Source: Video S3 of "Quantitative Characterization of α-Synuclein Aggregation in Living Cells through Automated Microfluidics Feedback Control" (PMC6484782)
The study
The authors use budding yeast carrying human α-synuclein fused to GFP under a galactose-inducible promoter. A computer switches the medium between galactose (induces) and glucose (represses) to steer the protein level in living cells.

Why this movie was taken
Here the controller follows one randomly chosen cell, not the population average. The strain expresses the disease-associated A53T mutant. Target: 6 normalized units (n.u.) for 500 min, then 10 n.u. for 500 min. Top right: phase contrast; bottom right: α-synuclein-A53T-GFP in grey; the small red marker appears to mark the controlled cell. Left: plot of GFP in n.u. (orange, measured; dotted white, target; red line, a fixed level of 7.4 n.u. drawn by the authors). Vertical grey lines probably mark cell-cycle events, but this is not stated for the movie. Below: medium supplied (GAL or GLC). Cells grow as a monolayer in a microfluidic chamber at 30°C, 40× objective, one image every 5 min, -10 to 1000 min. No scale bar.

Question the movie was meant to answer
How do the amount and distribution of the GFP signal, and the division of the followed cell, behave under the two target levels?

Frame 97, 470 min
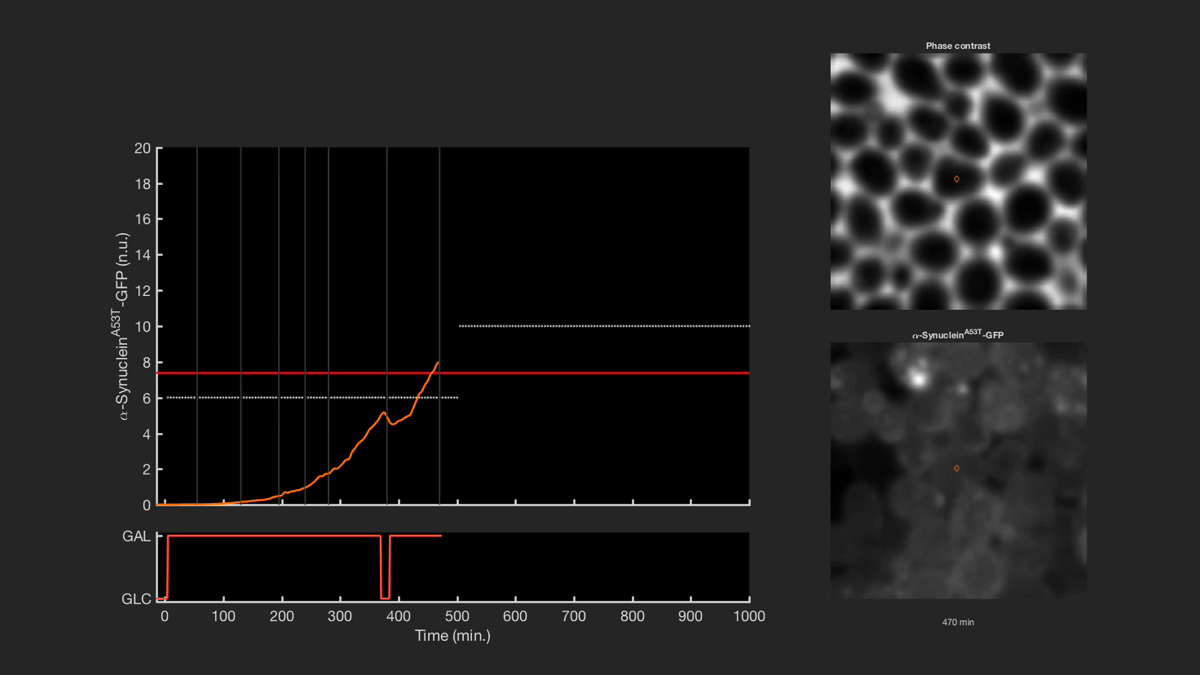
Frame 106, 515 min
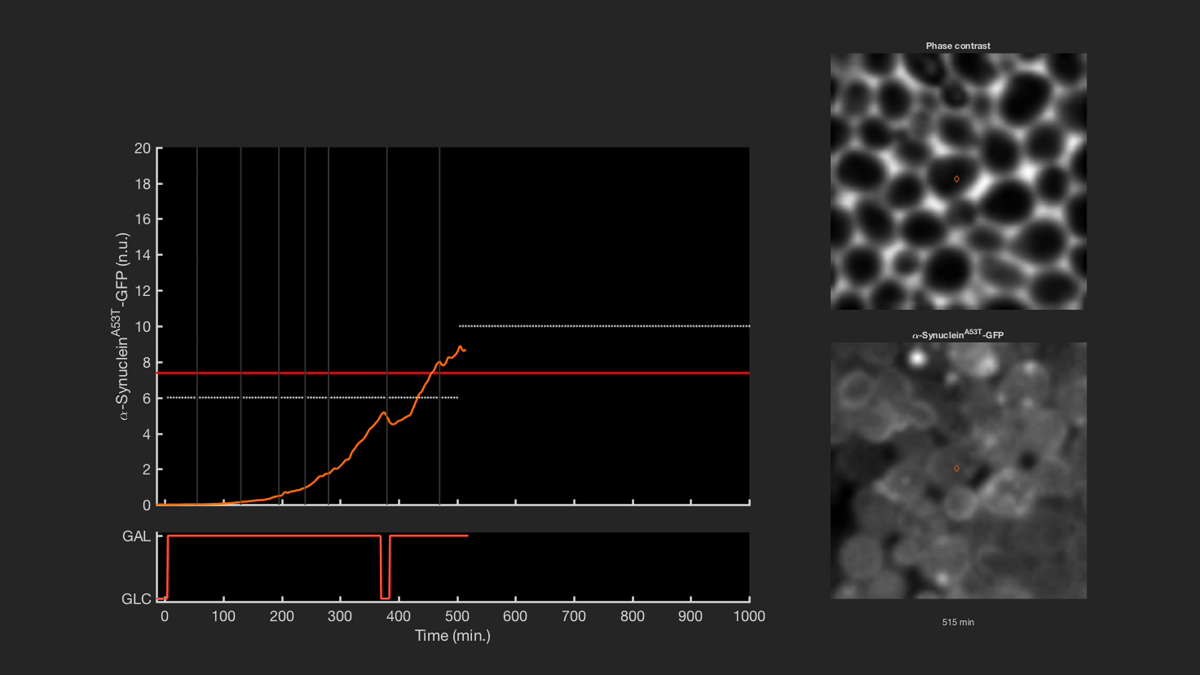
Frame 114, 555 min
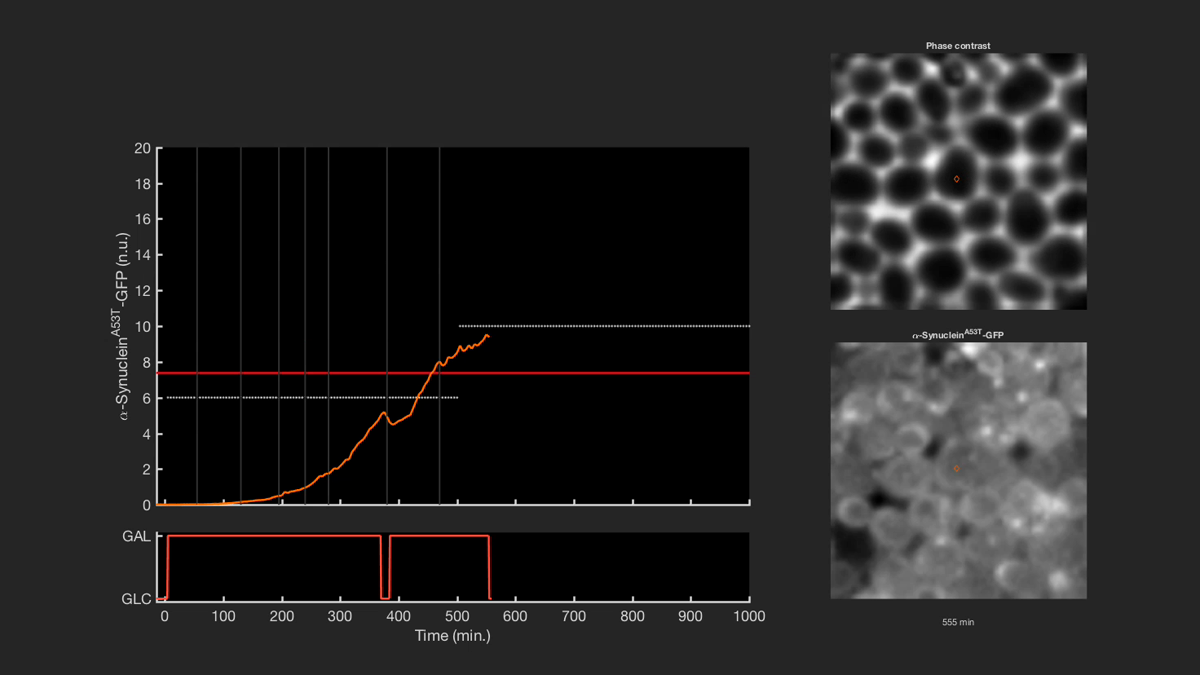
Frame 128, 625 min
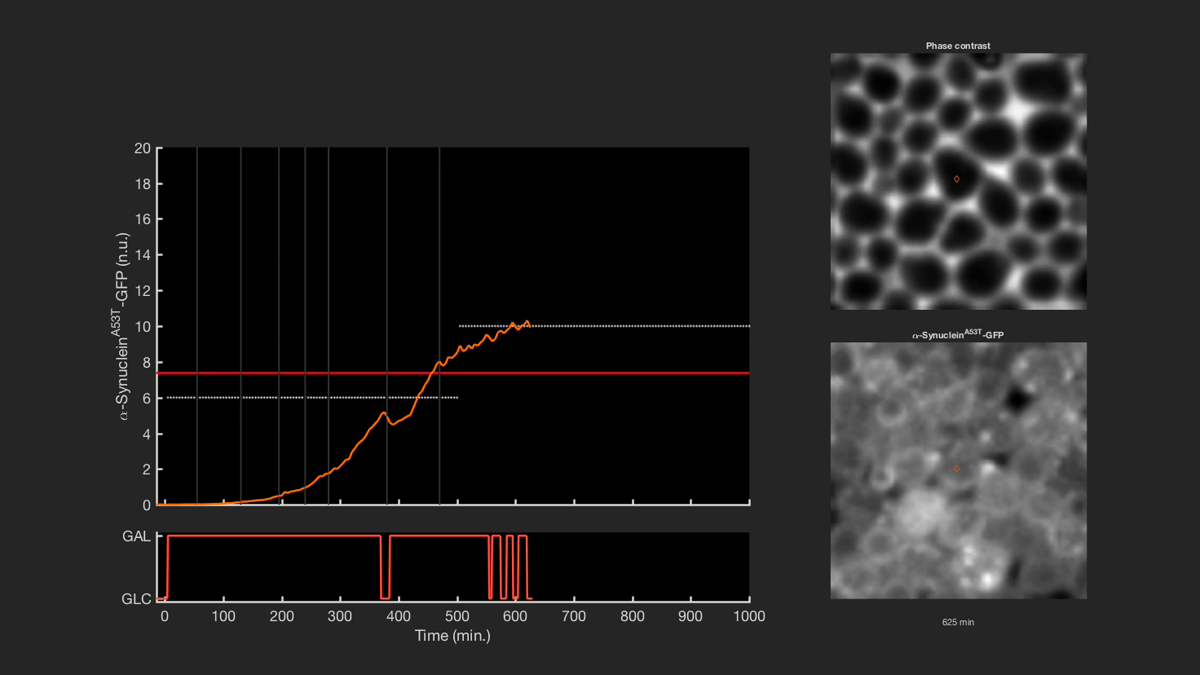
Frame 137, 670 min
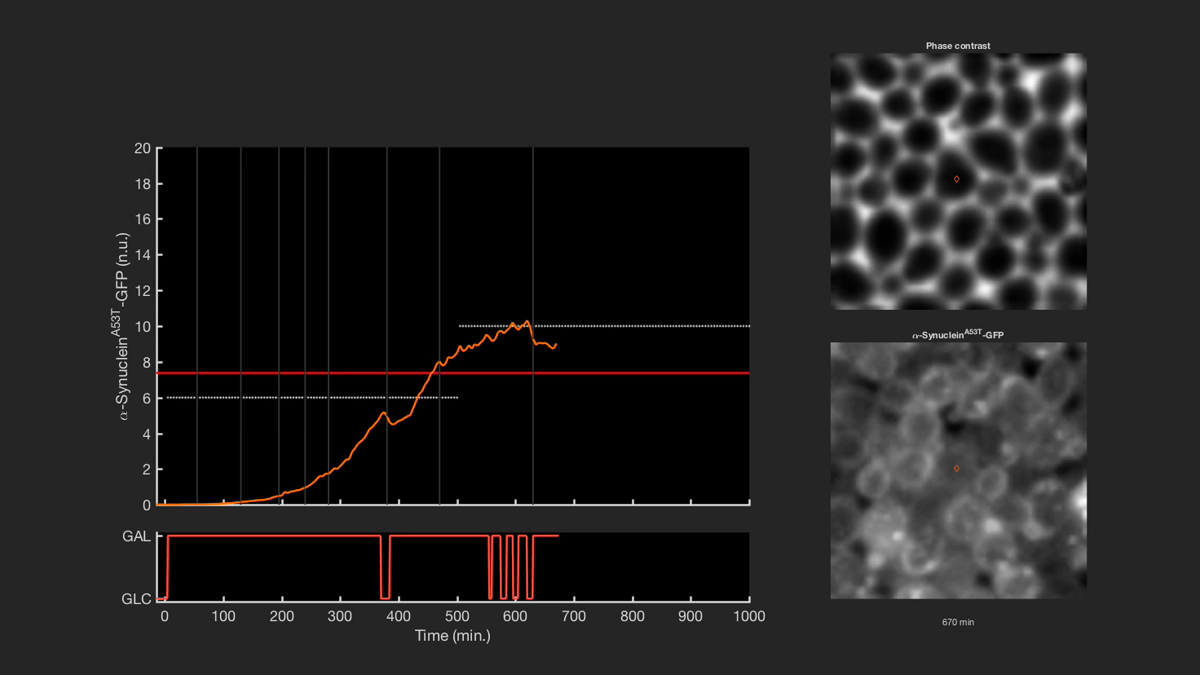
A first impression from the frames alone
The two long budding gaps are each about twice the other gaps, so the apparent slowdown may be two missed buds. The lines give gaps of about 160 and 155 min between 470 and 785 min, then 85 and 85 min. The long gaps are close to twice 78-80 min, and the earlier gaps were mostly 65-100 min. My notes read this as slower budding, but a cell that kept an 80-85 min rhythm with two unscored buds fits as well. The missing buds would fall near 550 and 707 min. The trace shows small dips soon after both times, and small cells of uncertain parentage lie beside the cell in these intervals. Both dips also coincide with glucose switches near 555 and 705 min, so they are weak support. If correct, 8-11 n.u. and a focus would have cost this cell little division time.

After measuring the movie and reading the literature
Two missed buds not seen; one stays possible
The two long pauses between buds in this one yeast cell are more likely two slow cycles than two overlooked buds, but the crowded images cannot rule out one overlooked bud, mainly in the first pause.

The test that would settle this, a neck or nuclear marker, does not exist for this movie, and my two chance controls were not significant. I can say which reading fits better, for one cell and two gaps.

The spacing is real: 160 and 155 min, then 85 and 85. One early line, at 240 min, is probably a division mark, because Figure 5A draws bud formation only on either side of it. The other gaps then average 84 min and the long ones are about 1.9 times that.

Two missed buds should give new small cells beside the mother near 550 and 707 min. An automated search found 0 of 2 in a window from 5 min before to 25 min after, against 4 or 5 of 5 scored lines. New cells are so frequent here that a random time scores 54-66%, and with a symmetric 15 min window one candidate, B, counts for the first gap. B starts against the tip of another cell, yet its GFP is closer to the followed cell. It stays possible. For the second gap no candidate falls where it would leave two normal cycles, so two missed buds is unlikely.

In favour of slow cycles, the small cells born at 475 and 630 fit the followed cell best on gap and halo, and the daughters of 4 of 4 tested events move away 5-15 min after the divisions drawn in Figure 5A. Two cautions: some neighbour opens away near a random time 53% of the time, giving about 8% by chance, and the authors scored from the same images. If their marks are right, the budded phase roughly doubled, from about 50-58 to 115 min. Parentage of the later scored buds J and K was weak in my own measurements.

The GFP dips cited near 550 and 707 are about 0.3 n.u. and start with glucose at 554 and 704 min. Five of six scored events drop 0.6-2.0, but the 470 event drops only 0.13, so the dips decide nothing.

In Video S4, gaps of 205 and 256 min are about 2.4 and 3.0 cycles, so there is no consistent multiple.

The paper states and plots this slowing, with manual scoring and a population rise from 96 to 140 min. That buds can be missed is known. The cause is untested here: gaps return to 85 min after 785 while GFP stays near 8-10 n.u. The finding is mostly ordinary, with one unresolved bud.

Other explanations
Both gaps hide a bud (the first reader's case): about 4%. For: the 2:1 ratio. Against: no candidate in the second gap would leave two normal gaps (needs a bud at about 695-720 min; 0 detected).
One missed or misassigned bud, mostly in the first gap: about 20%. Best candidate B, which would split it into about 55-60 and 100 min. For: timing near normal; GFP closer to the followed cell (log2 +0.16) than to the right-hand cell (-0.44). Against: it starts 1.0 px from that cell's pointed tip with the darkest connection (0.51), against 9.8 px and 0.69 for the followed cell. A (485 min) has a visible tip on the lower-left cell. Second gap: D (640) is compatible with the followed cell but 10 min after C, so could replace C, not add a cycle; E (675-680) moves 31 px away; F (735-750) has its darkest path to the followed cell in the first frames, then from 760 to the cell below, and would give uneven 105 and 50 min gaps; G is excluded by GFP (-1.21).
Another cause of real slowing (glucose pulses, crowding): not separable in one cell. The first long gap begins at 470, before the 554 min pulses; gaps return to 85 min after pulses end at 774, while GFP stays near 8-10 n.u..

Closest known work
PMC6484782 (opened; source): same cell and long cycles, read as slowing. It does not test missed buds in the passages read. Left as new: only an inconclusive image check of that doubt.
PMC10371227 (opened; BABY): buds may be missed entirely, move in Z and be hard to see by focal plane; births often assigned manually or with markers. Same general concern, other strains and question.
PMC13169175, PMC12637452 (not opened; openings only): dense packing makes lineage tracing hard; manual division counting is prone to bias.
PMC4014446 (not opened): alpha-synuclein inclusion clearance; no match in its opening.

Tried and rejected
Early crops were off-centre and discarded. Segmented area of the followed cell shows no clean per-cycle rhythm. GFP dip as a bud marker: fails for the scored 470 event. Birth-timing match: hit rate not clearly above chance. Separation timing: 4 of 4, but chance about 8%. Closeness as proof of attachment: rejected, since non-daughters B, D and F also stay within about 12 px for long periods. Automatic tracks of F, I, B and D broke or began late; F was also placed by hand. The earlier claim that the daughters show the gaps to be single cycles was narrowed after these controls. Whole-multiple clustering cannot be tested in two cells.

